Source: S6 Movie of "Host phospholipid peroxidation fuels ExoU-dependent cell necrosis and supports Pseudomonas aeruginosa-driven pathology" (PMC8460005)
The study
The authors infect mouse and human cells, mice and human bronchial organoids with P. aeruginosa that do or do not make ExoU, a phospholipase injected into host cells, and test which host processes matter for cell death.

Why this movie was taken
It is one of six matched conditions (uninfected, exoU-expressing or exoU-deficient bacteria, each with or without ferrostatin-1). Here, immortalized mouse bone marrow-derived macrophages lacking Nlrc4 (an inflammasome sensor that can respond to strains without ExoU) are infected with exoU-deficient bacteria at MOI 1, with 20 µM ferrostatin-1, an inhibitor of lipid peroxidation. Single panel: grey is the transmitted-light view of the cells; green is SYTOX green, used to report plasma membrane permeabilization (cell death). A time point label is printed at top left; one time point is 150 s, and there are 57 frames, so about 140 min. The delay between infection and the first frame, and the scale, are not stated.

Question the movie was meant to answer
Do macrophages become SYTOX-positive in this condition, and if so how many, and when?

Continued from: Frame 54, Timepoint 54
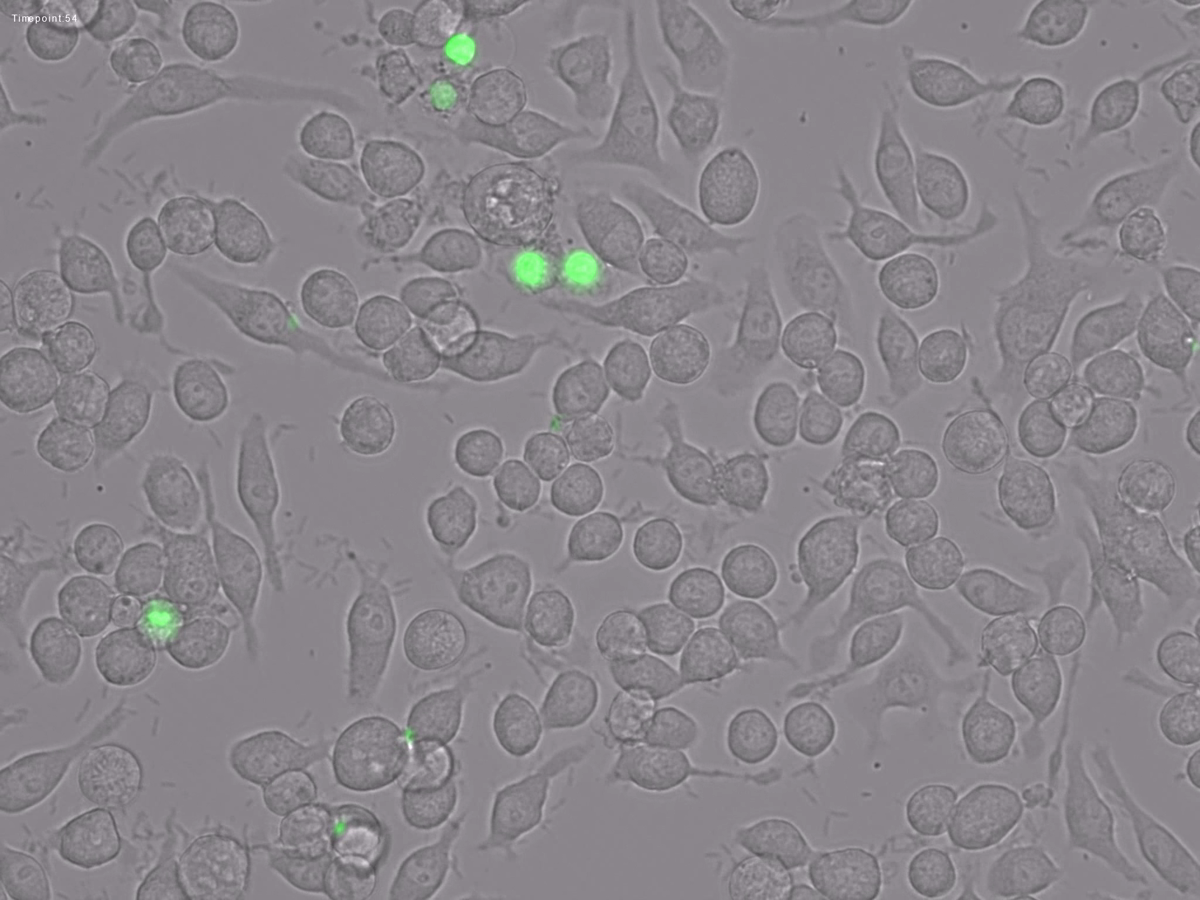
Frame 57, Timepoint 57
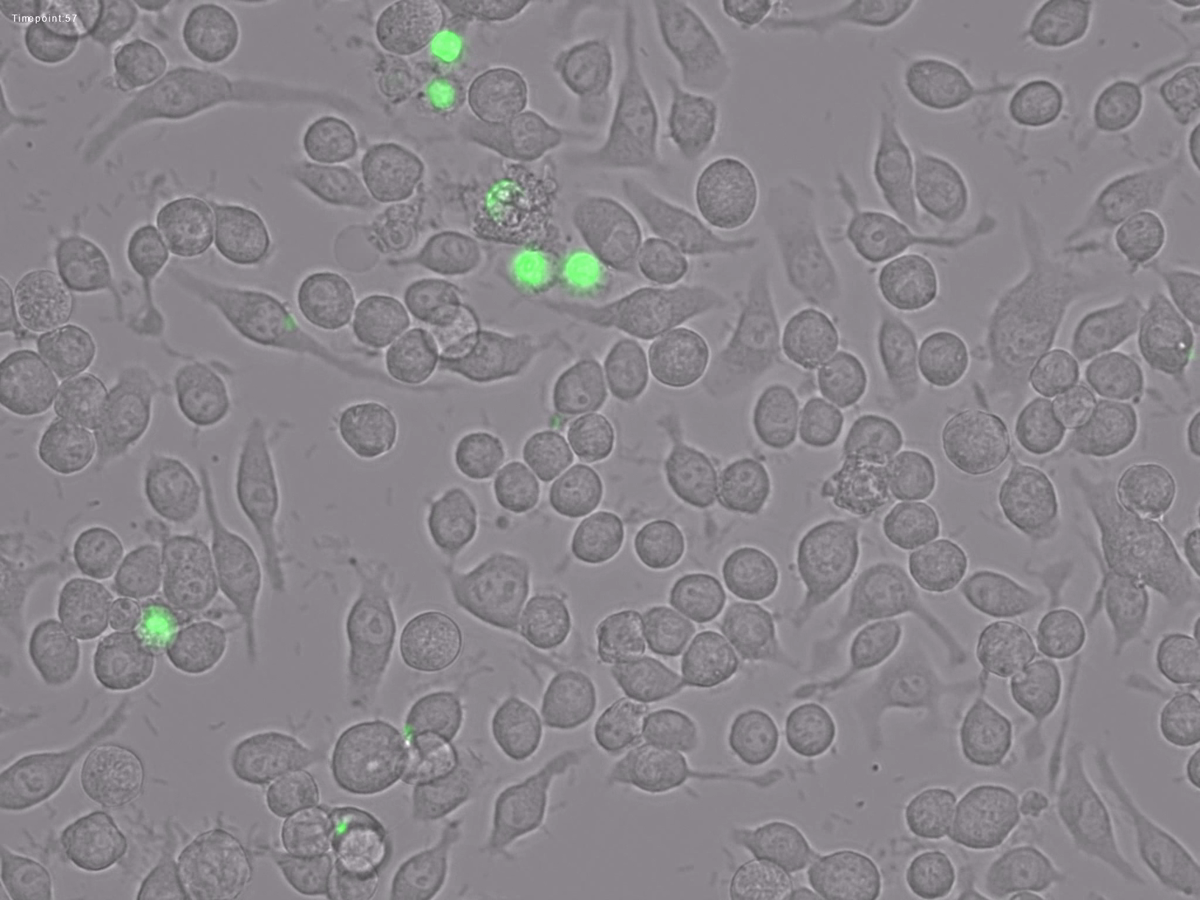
The large granular macrophage becomes the sixth clear death, and it ruptures abruptly. It stays swollen and thin-bordered until about 137 min, then within one 150 s step loses that smooth border, collapses into a rough granular body and admits SYTOX. Swelling followed by collapse fits osmotic lysis. The dye stains a patchy curved band around its bright contents, perhaps a nucleus displaced by a vacuole, or engulfed DNA.

Near the top, a third cell beside the dead pair has turned ragged and pale over the last few steps and shows a first faint SYTOX signal in the final frame, probably a seventh death beginning. The slowly filling nucleus next to it brightens and appears more compact. On the large cell's other side, a ragged macrophage inflates a smooth, pale membrane balloon over the last two steps. This suggests membrane detaching from its cortex under pressure, but the cell still excludes dye, so it is only a candidate.

By 140 min, six of well over a hundred macrophages have clearly lysed and a seventh is probably starting, all after about 80 min and mostly near one another. Without NLRC4, ExoU or unchecked lipid peroxidation, death is thus late and sparse but still occurs; its cause is not shown here.

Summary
These macrophages kept SYTOX out for about 80 min (Timepoints 1–33) while spreading, rounding, ruffling and migrating. Several refractile or lobed cells recovered, so rounding alone did not predict death. SYTOX-positive remnants, probably DNA-containing debris, sat beside living cells, and one was carried at a fixed distance behind the nucleus of a migrating spindle-shaped cell. Short rods, probably bacteria, became numerous late in the movie.

The first cell turned pale and grainy by 80 min and admitted dye at about 82 min. A cell near the top stained weakly by about 97 min and filled slowly. The first cell's mottled neighbour followed at about 100 min. A left-hand cluster cell, shrunken and refractile from the start, collapsed and then stained from about 102 min, slowly and in clumps. The top cell's neighbour followed at about 125 min. The large granular cell swelled, collapsed and stained at the last step, near 140 min, when another ragged cell near the top also began to stain faintly.

In other work, NLRC4 drives rapid pyroptosis, ExoU destroys membrane phospholipids, and ferrostatin-1 limits lipid peroxidation. With the first two absent and the drug present, most cells stayed sealed.

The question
Yes, but few do. Six macrophages become clearly SYTOX-positive, with a faint seventh, among about 170 to 180 counted by eye in the last frame: roughly 4%, starting at about 82 min. Timepoint 33 shows no nuclear entry, Timepoint 40 the first clear death, Timepoints 47 and 54 further deaths, and Timepoint 57 the final ones. The small remnants present from the start are not counted.

The matched movies put this in context, with one field each. Over the same 140 min, about three new nucleus-sized signals appear in uninfected cells, six or seven in uninfected cells with ferrostatin-1, five with ExoU-deficient bacteria without the drug, about ten with ExoU and the drug, and about 35 with ExoU alone. The deaths here are therefore no more numerous than in the uninfected drug control, and heavy killing needs ExoU. These movies cannot give time since infection or show whether death accelerates later, and replicate fields are needed.

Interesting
1. Macrophage movement slows. Frame-to-frame change in the cells falls to about a quarter of its starting level. It also falls, to about 40%, in uninfected cells with ferrostatin-1, so injected toxins are not needed for slowing, although ExoS or ExoT, which target Rho GTPases in other work (PMC10511713), could add to it. Uninfected cells without the drug do not slow, so the cause is unsettled; settling, crowding or the drug could contribute. Test with tracked cells, replicate fields and vehicle controls.

2. Deaths cluster: two adjacent pairs, with the large granular cell beside one. Six deaths scattered evenly at random would lie this close only about once in 80 trials, but cells are themselves clumped and this is one field. Shared bacterial load or signals from lysed cells could explain it. Test with fluorescent bacteria, statistics using real cell positions, and washing or flow.

3. Dye entry differs: rapid and smooth, slow, clumped, or patchy with abrupt collapse. Four cells here turn pale before a round nucleus fills, whereas a cell followed in the uninfected drug control shrinks and breaks into beads before its lobed fragments stain. Similar numbers may therefore hide different deaths. Fairly sure of the differences, unsure of the cause. Test with caspase reporters and gasdermin D or NINJ1 loss; in other work cell swelling triggers NINJ1 assembly (PMC10657445). A nuclear label would also identify the large cell's ringed contents.

